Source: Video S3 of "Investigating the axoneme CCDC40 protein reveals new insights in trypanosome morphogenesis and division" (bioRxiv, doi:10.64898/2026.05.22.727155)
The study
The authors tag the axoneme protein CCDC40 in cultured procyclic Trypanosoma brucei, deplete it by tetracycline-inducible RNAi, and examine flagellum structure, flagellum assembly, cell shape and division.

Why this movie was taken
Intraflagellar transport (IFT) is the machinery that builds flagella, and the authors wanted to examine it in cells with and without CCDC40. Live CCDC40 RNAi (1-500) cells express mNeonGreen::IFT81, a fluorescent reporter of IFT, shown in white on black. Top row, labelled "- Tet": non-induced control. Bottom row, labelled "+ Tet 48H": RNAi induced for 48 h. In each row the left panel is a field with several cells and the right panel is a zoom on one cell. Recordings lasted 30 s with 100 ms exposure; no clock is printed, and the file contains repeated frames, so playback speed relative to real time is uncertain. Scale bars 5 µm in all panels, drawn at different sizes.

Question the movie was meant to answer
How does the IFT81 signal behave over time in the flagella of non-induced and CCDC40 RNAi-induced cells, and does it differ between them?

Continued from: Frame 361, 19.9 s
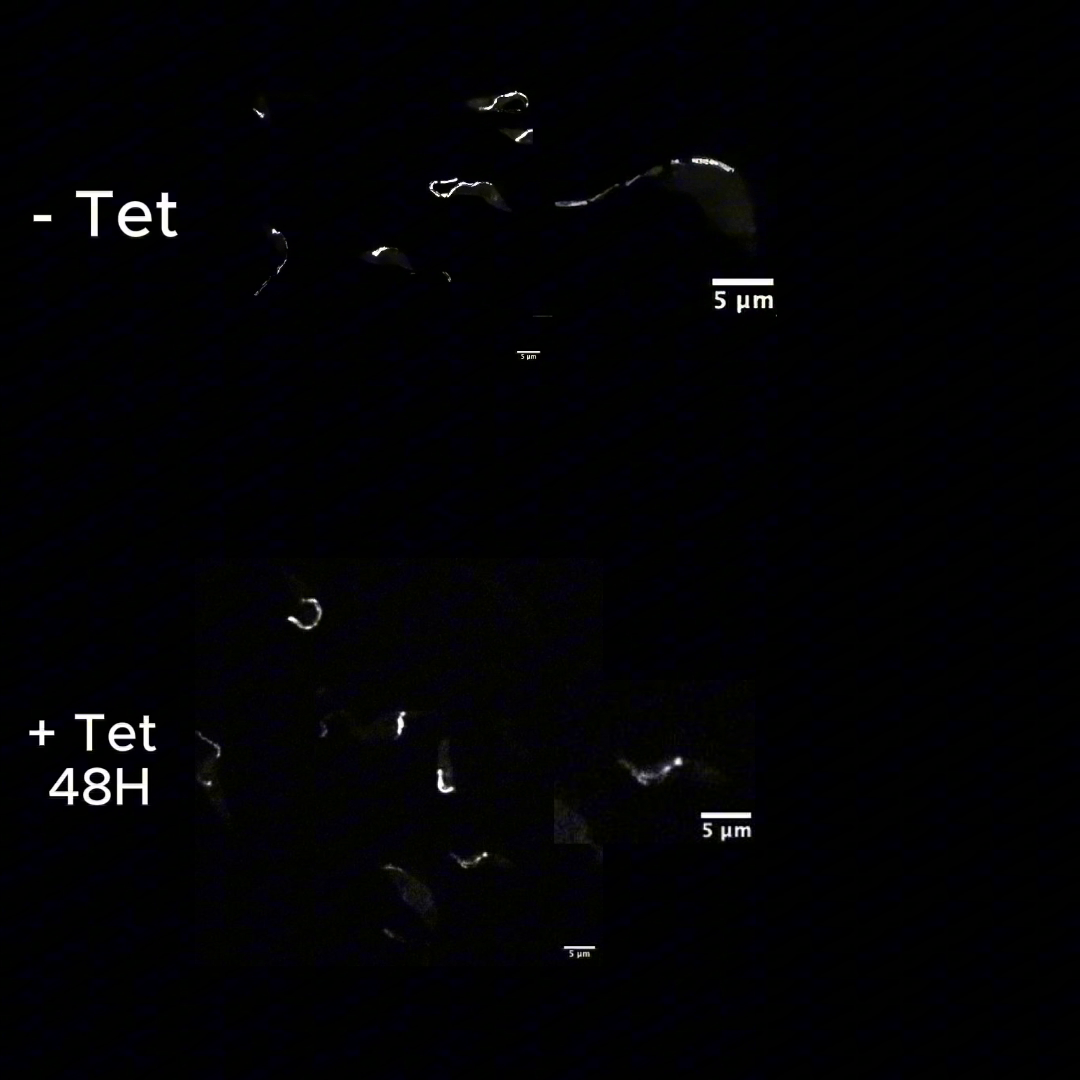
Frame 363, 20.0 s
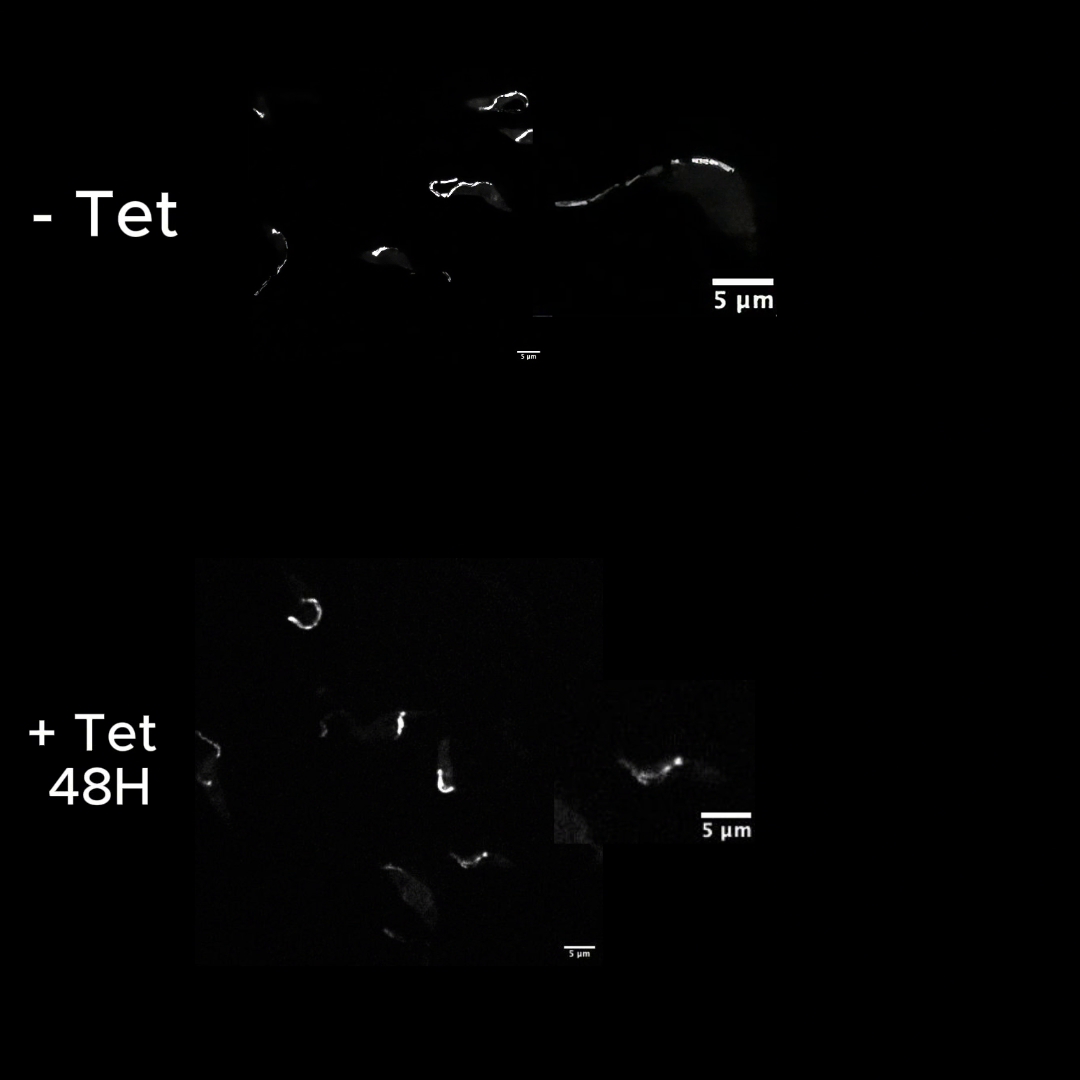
IFT81 shows no redistribution in either condition, because both frames appear to show the same recorded image. In the control cell, the compact patch ahead of the proximal block keeps its place and the dark gaps on both sides. Because it survives the change in video encoding, it is more likely a real cluster of IFT material, perhaps a small train, but its direction remains unknown. The distal stretch is still loaded.

In the induced field, one cell with a short, very bright stretch also has faint IFT81 segments beyond the opposite end of its dim body. Trains have run along these segments away from the body toward a brighter far end, so they mark a flagellum of that cell, with its tip there. The bright stretch is then the proximal part of that flagellum or a second, shorter one; it need not be the whole labelled length. Such saturated stretches cannot show whether trains move inside them. The curled flagellum keeps its clusters.

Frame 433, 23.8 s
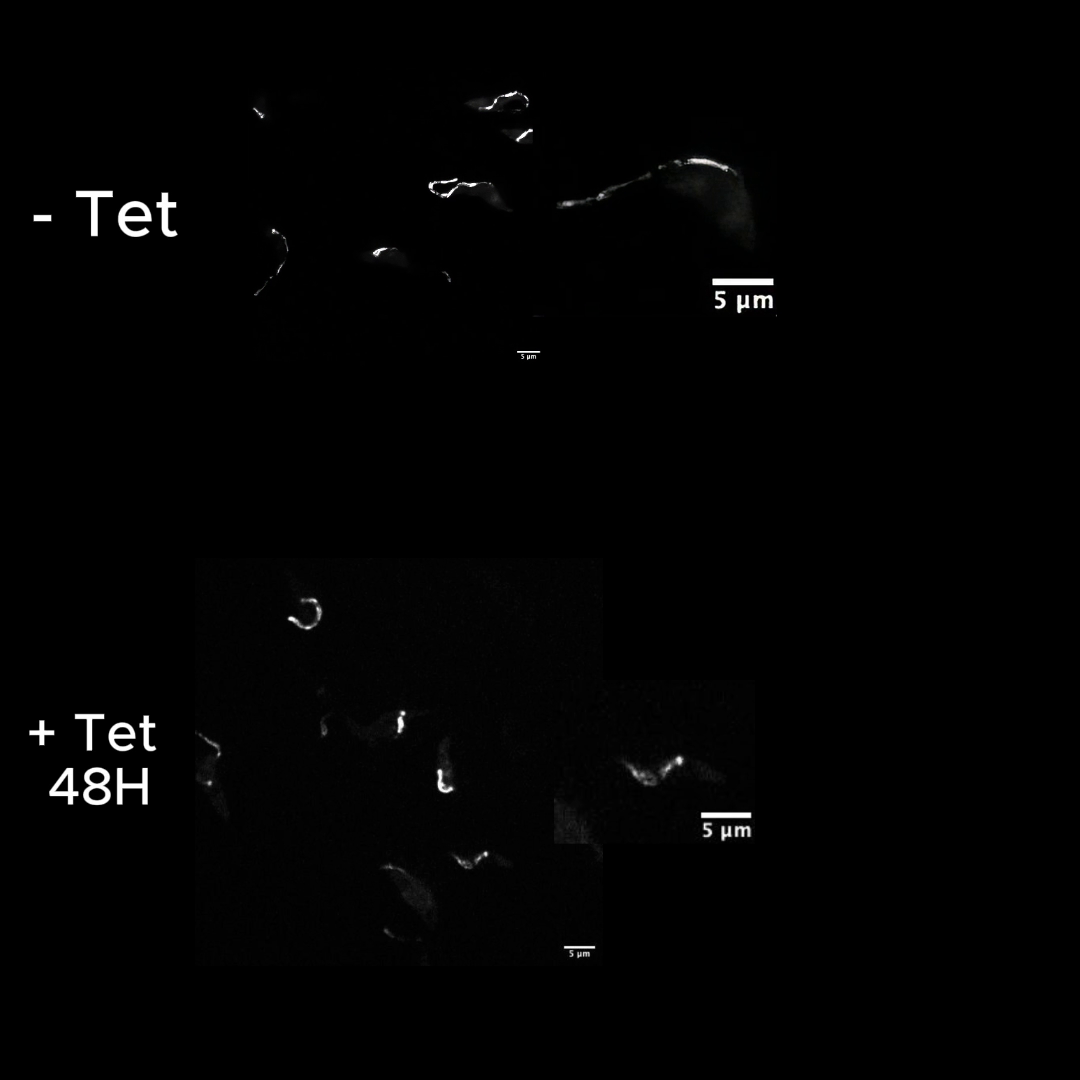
The control flagellum takes in its last two trains and then begins to unload the tip. By about 21 s both bright patches have merged with the distal stretch, and the last micrometre of the tip roughly doubles in brightness by 22 s. It then falls by about a third by 23.8 s, with no new bright train arriving. The middle of the flagellum is now only about half as bright as before. What moves there shifts mainly toward the base, at roughly 3 µm per second of playback, including a compact spot that leaves the region behind the tip from about 23 s. This is the retrograde return by dynein-2 that tip clearance implies. The block near the base stays bright, but it sends out no bright train, so release from the pool is probably pausing.

In the enlarged induced cell, patches still run outward along both IFT81 lines from the body-side spot, and in the lower-edge flagellum a train reaches the far end early in this interval and another enters at about 22 s. The curled flagellum's clusters stay in place. Outward IFT after CCDC40 depletion is as evident here as in the control.

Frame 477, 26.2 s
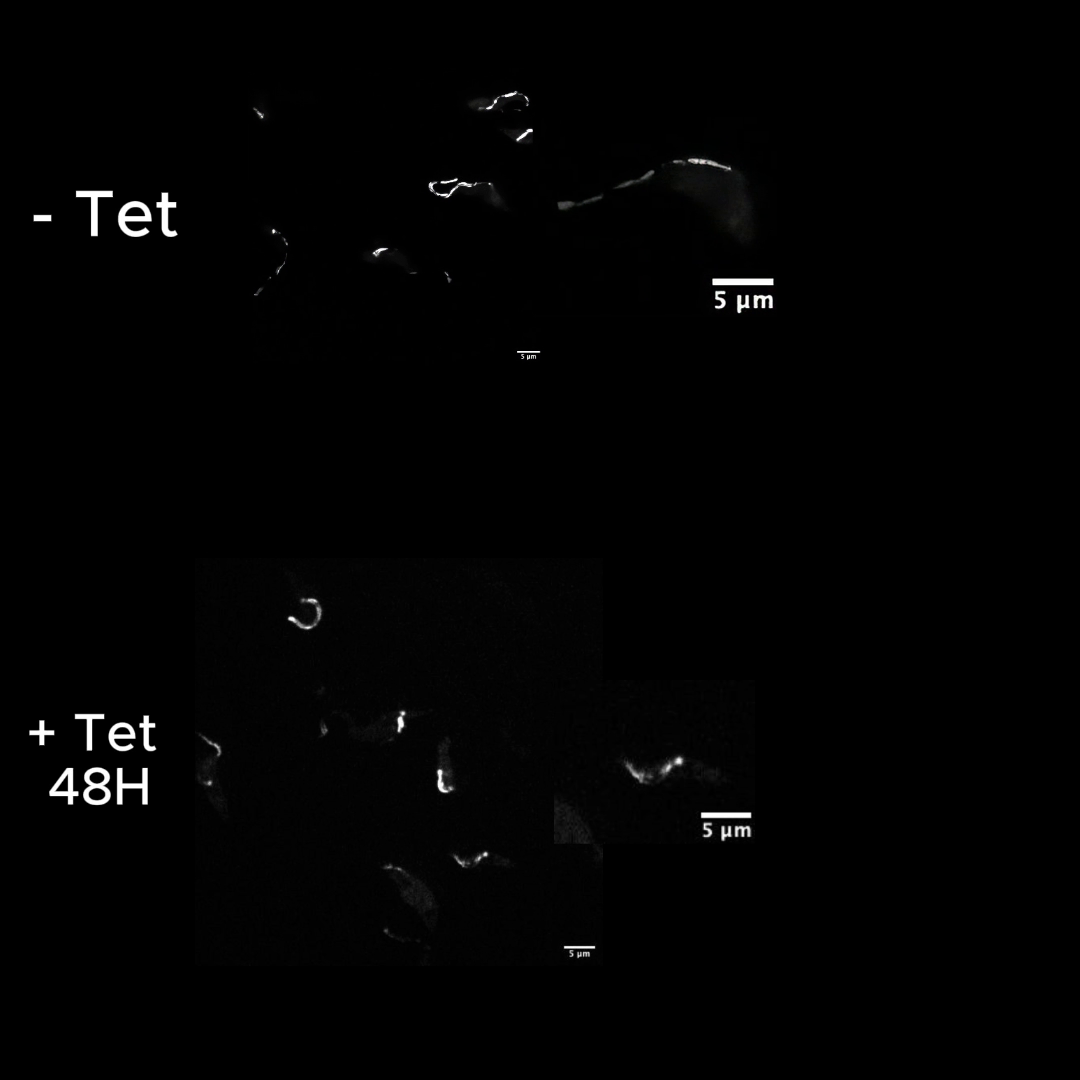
The control flagellum continues to empty. Its tip dims by roughly a further third or more, relative to the proximal block, and no bright train reaches it. A gap of about 1.5-2 µm opens ahead of the proximal block at about 24.5 s and is then bridged by dim signal, partly from material moving in from the tip side. The net movement along the flagellum is still toward the base. This fits dynein-2 returning earlier deliveries while few trains leave the retained basal pool. I cannot say whether this pause is normal variation or a response to illumination or immobilisation.

In the wider control field, a bright train emerges from beneath the body of the cell with the short, bright stretch and sets off along the segment beyond it, so IFT has not stopped in control cells generally.

In the enlarged induced cell, patches again advance along the two IFT81 lines away from the persistent spot. In the lower-edge flagellum new trains follow one another outward. The curled flagellum shows no clear directional progress.

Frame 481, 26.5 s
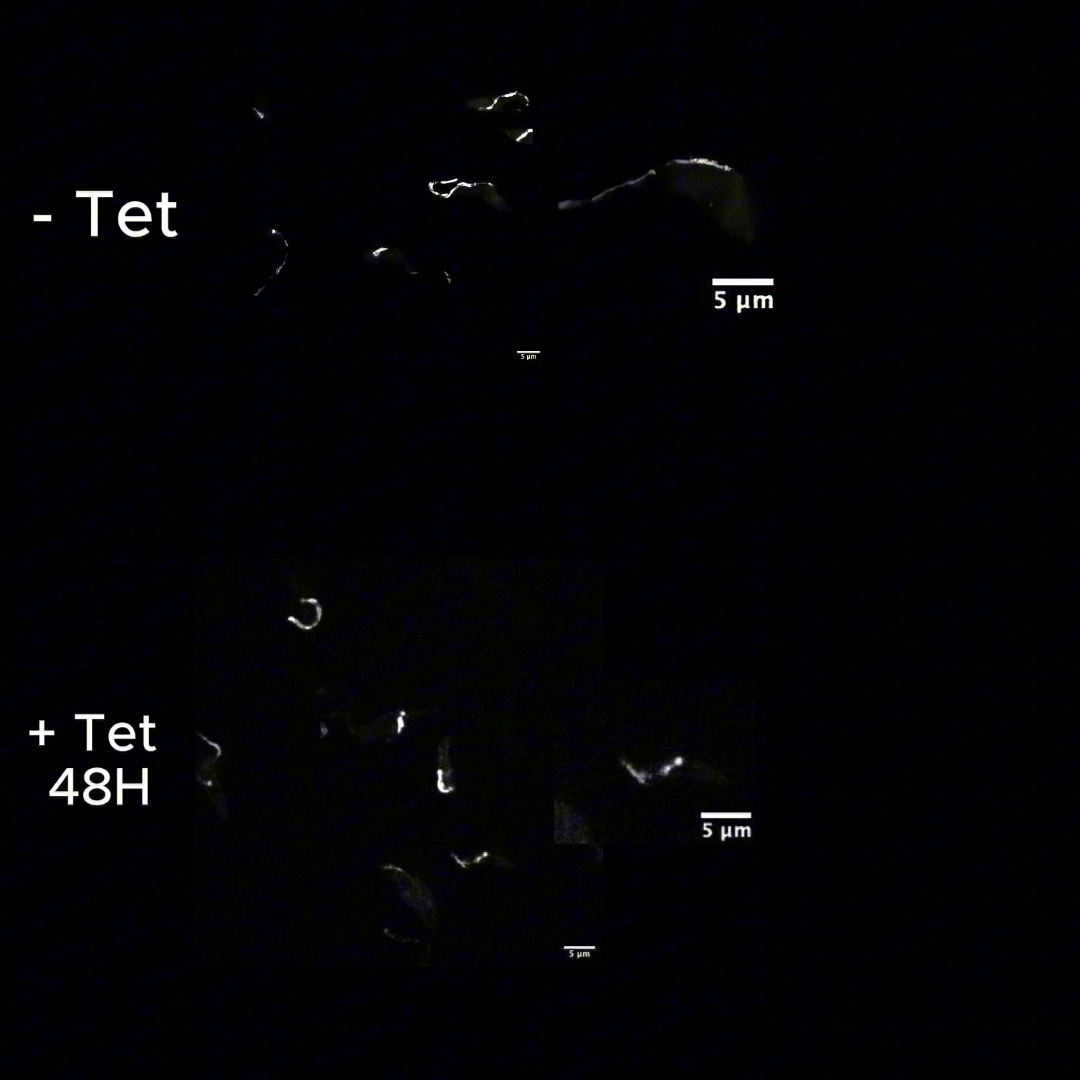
IFT material shifts only slightly along the control flagellum, and this interval is too short, and the re-encoding of the image too disruptive, to establish a transport event. The gap of about 1 µm between the mid-flagellum segment and the thin distal segment closes, so IFT81 now forms a nearly unbroken, dim line toward the tip. An outward train could do this, but the recent net movement here has been toward the base, so retrograde material spreading back is at least as likely. Nearer the base, the small patch joins the bright block behind it. The flagellum holds its course, but smearing by the encoder could also bridge these gaps. The tip keeps a dim accumulation, reduced from its earlier load.

In the enlarged induced cell, IFT81 keeps its body-side spot and its two lines, and the curled flagellum's signal stays in place. The interval is too short to show new train movement there.

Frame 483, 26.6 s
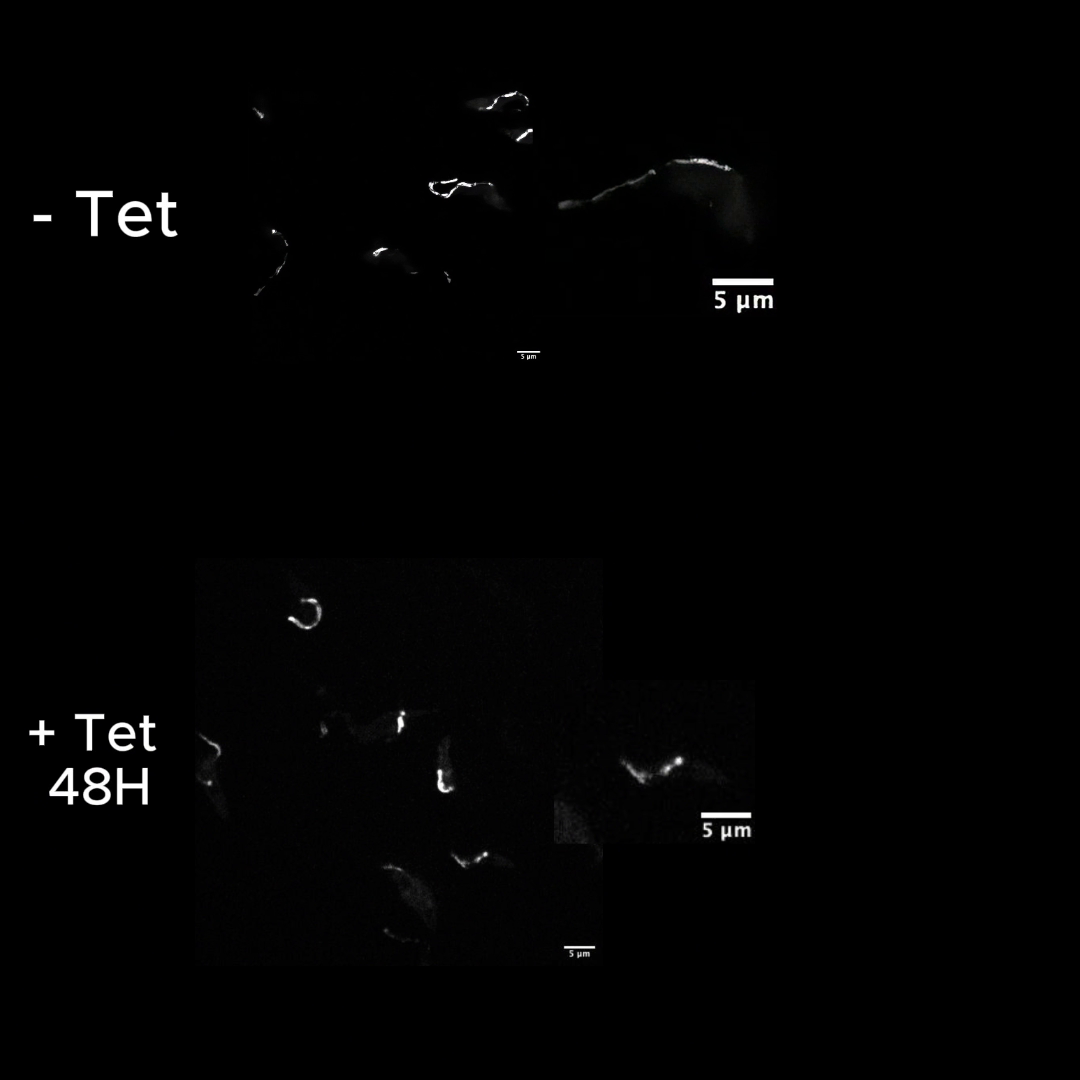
IFT81 shows no redistribution in either condition, because both frames appear to show the same recorded image. In the control cell, the thin line linking mid-flagellum to the tip persists as the video encoding becomes cleaner. The gap closure noted at 26.5 s is therefore more likely to reflect IFT material that really spread along the flagellum, although its direction cannot be read from these frames. A narrow dark gap still separates this line from the bright proximal stretch.

In the induced field, a cell at the edge carries a curved IFT81 line and a separate compact spot on its dim body. The spot could be a basal pool, with the flagellum between them out of focus, or a short new flagellum; no axoneme or basal-body marker distinguishes these. The curled flagellum keeps its patches in place, unlike the enlarged induced cell, where patches have moved along the flagellum.

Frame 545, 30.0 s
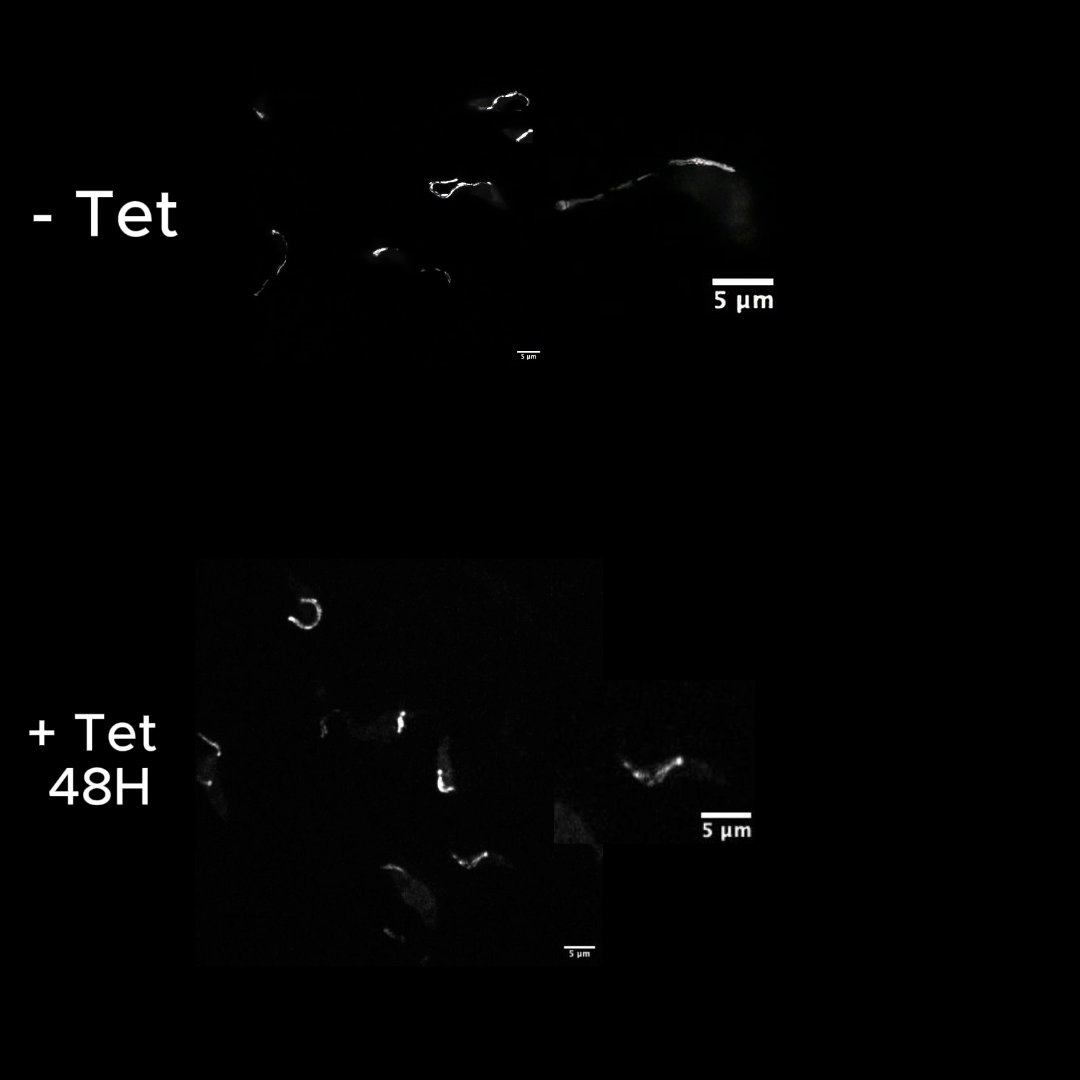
The control flagellum ends the recording with little outward traffic. Dim IFT81 fills a stretch of a few micrometres behind the tip at about 28.5 s, but the tip itself stays dim, so no bright train is delivered. Streaks in the middle move toward the base, one covering about 4 µm at some 1.3 µm per second of playback and reaching the edge of the proximal block by about 29.3 s. The patch lying ahead of that block is therefore at least partly returning material. The proximal block remains bright over about 4 µm despite some dimming, so the pool is not exhausted; release has slowed in this flagellum. In the wider control field, trains still run outward toward another tip.

In the enlarged induced cell, a train on the outer line reaches the far end at about 27 s, and others leave the persistent spot. In the lower-edge flagellum a train travels about 6 µm outward at some 1.8 µm per second of playback, matching the control field. The curled flagellum keeps its clusters. IFT therefore continues after CCDC40 depletion, even on a flagellum whose axoneme appears split. A small change in speed or frequency would need measurements from many cells.

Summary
IFT moves building material between a flagellum's base and tip. IFT81 belongs to IFT-B, and other work shows that kinesin-2 drives outward trains and dynein-2 returns them. In the enlarged control cell, which barely moves, bright trains leave the stretch beside the body (about 4-14 s) and reach the tip at about 4, 10, 14 and 20-21 s, at 1.2-1.7 µm/s of playback. The tip lengthens as each arrives and loses brightness only later (8.3, 16.5-19 and after 22 s). From about 20.5 s no bright train leaves; dim material moves mainly toward the base and the tip empties, while the basal block stays loaded. In a second control flagellum, outward trains run at 1.7-1.9 µm/s and retrograde ones at 2.4-3.0 µm/s (8.3-10.4 and 16.4-18.5 s).

After 48 h of CCDC40 RNAi, the enlarged cell's flagellum carries IFT81 on two lines about 0.6 µm apart that stay in place, so its axoneme is probably split. Trains leave the basal spot, run along these lines at about 0.7-1.3 µm/s and light up the far end at 5.1, 12.5, 15.8, 19.5 and 27.1 s. In two other induced flagella, trains travel outward at 1.7-2.1 µm/s. A curled flagellum keeps its clusters almost in place. The movie lasts 30 s, like the recording, so playback is probably close to real time, but no clock confirms it.

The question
The movie answers this largely. IFT81 enters and moves along flagella in both conditions. Induced trains are clearest at 0-5.0 and 9.5-12.5 s in the enlarged cell, and at 2.4-6.2, 12.7-19.3 and 26-29.5 s in the flagellum at the lower edge. In still, sparse flagella, outward speeds are alike (about 1.7-1.9 µm/s control, 1.7-2.1 induced), and published T. brucei values are near 2.5 µm/s (PMC4003483). Trains persist even where the axoneme appears split, so loss of IFT does not readily explain flagellar defects after CCDC40 depletion. Traffic on the split flagellum is slower than in those flagella, but slow tracks also occur in controls. Retrograde return is seen directly only in controls; in induced cells it is too faint to establish. A few cells cannot exclude a modest difference in speed or frequency.

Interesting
1. IFT keeps running on both lines of the split flagellum. Trains normally use only some doublets (PMC11148470), so each strand may hold one usable set. I am fairly sure of the two moving tracks, less that they are separated doublets and not two flagella. Axoneme staining in expanded cells, matched to live IFT, would test it.

2. The enlarged control flagellum stops sending bright trains after about 14 s, and its tip empties some 8 s later. Trains may be released in bouts, or this flagellum may be slowing on the slide; in Leishmania, adhesion to glass slows IFT (PMC11148470). My confidence in the pause is moderate, low for its cause. Longer recordings and photobleaching of the base would help.

3. The induced curled flagellum keeps fixed clusters while its neighbours carry trains. Only a weak, slow drift is detectable. It could hold stalled trains where the axoneme is damaged, but one flagellum is not evidence of a general defect. Kymographs of many still flagella with an axoneme marker would tell.

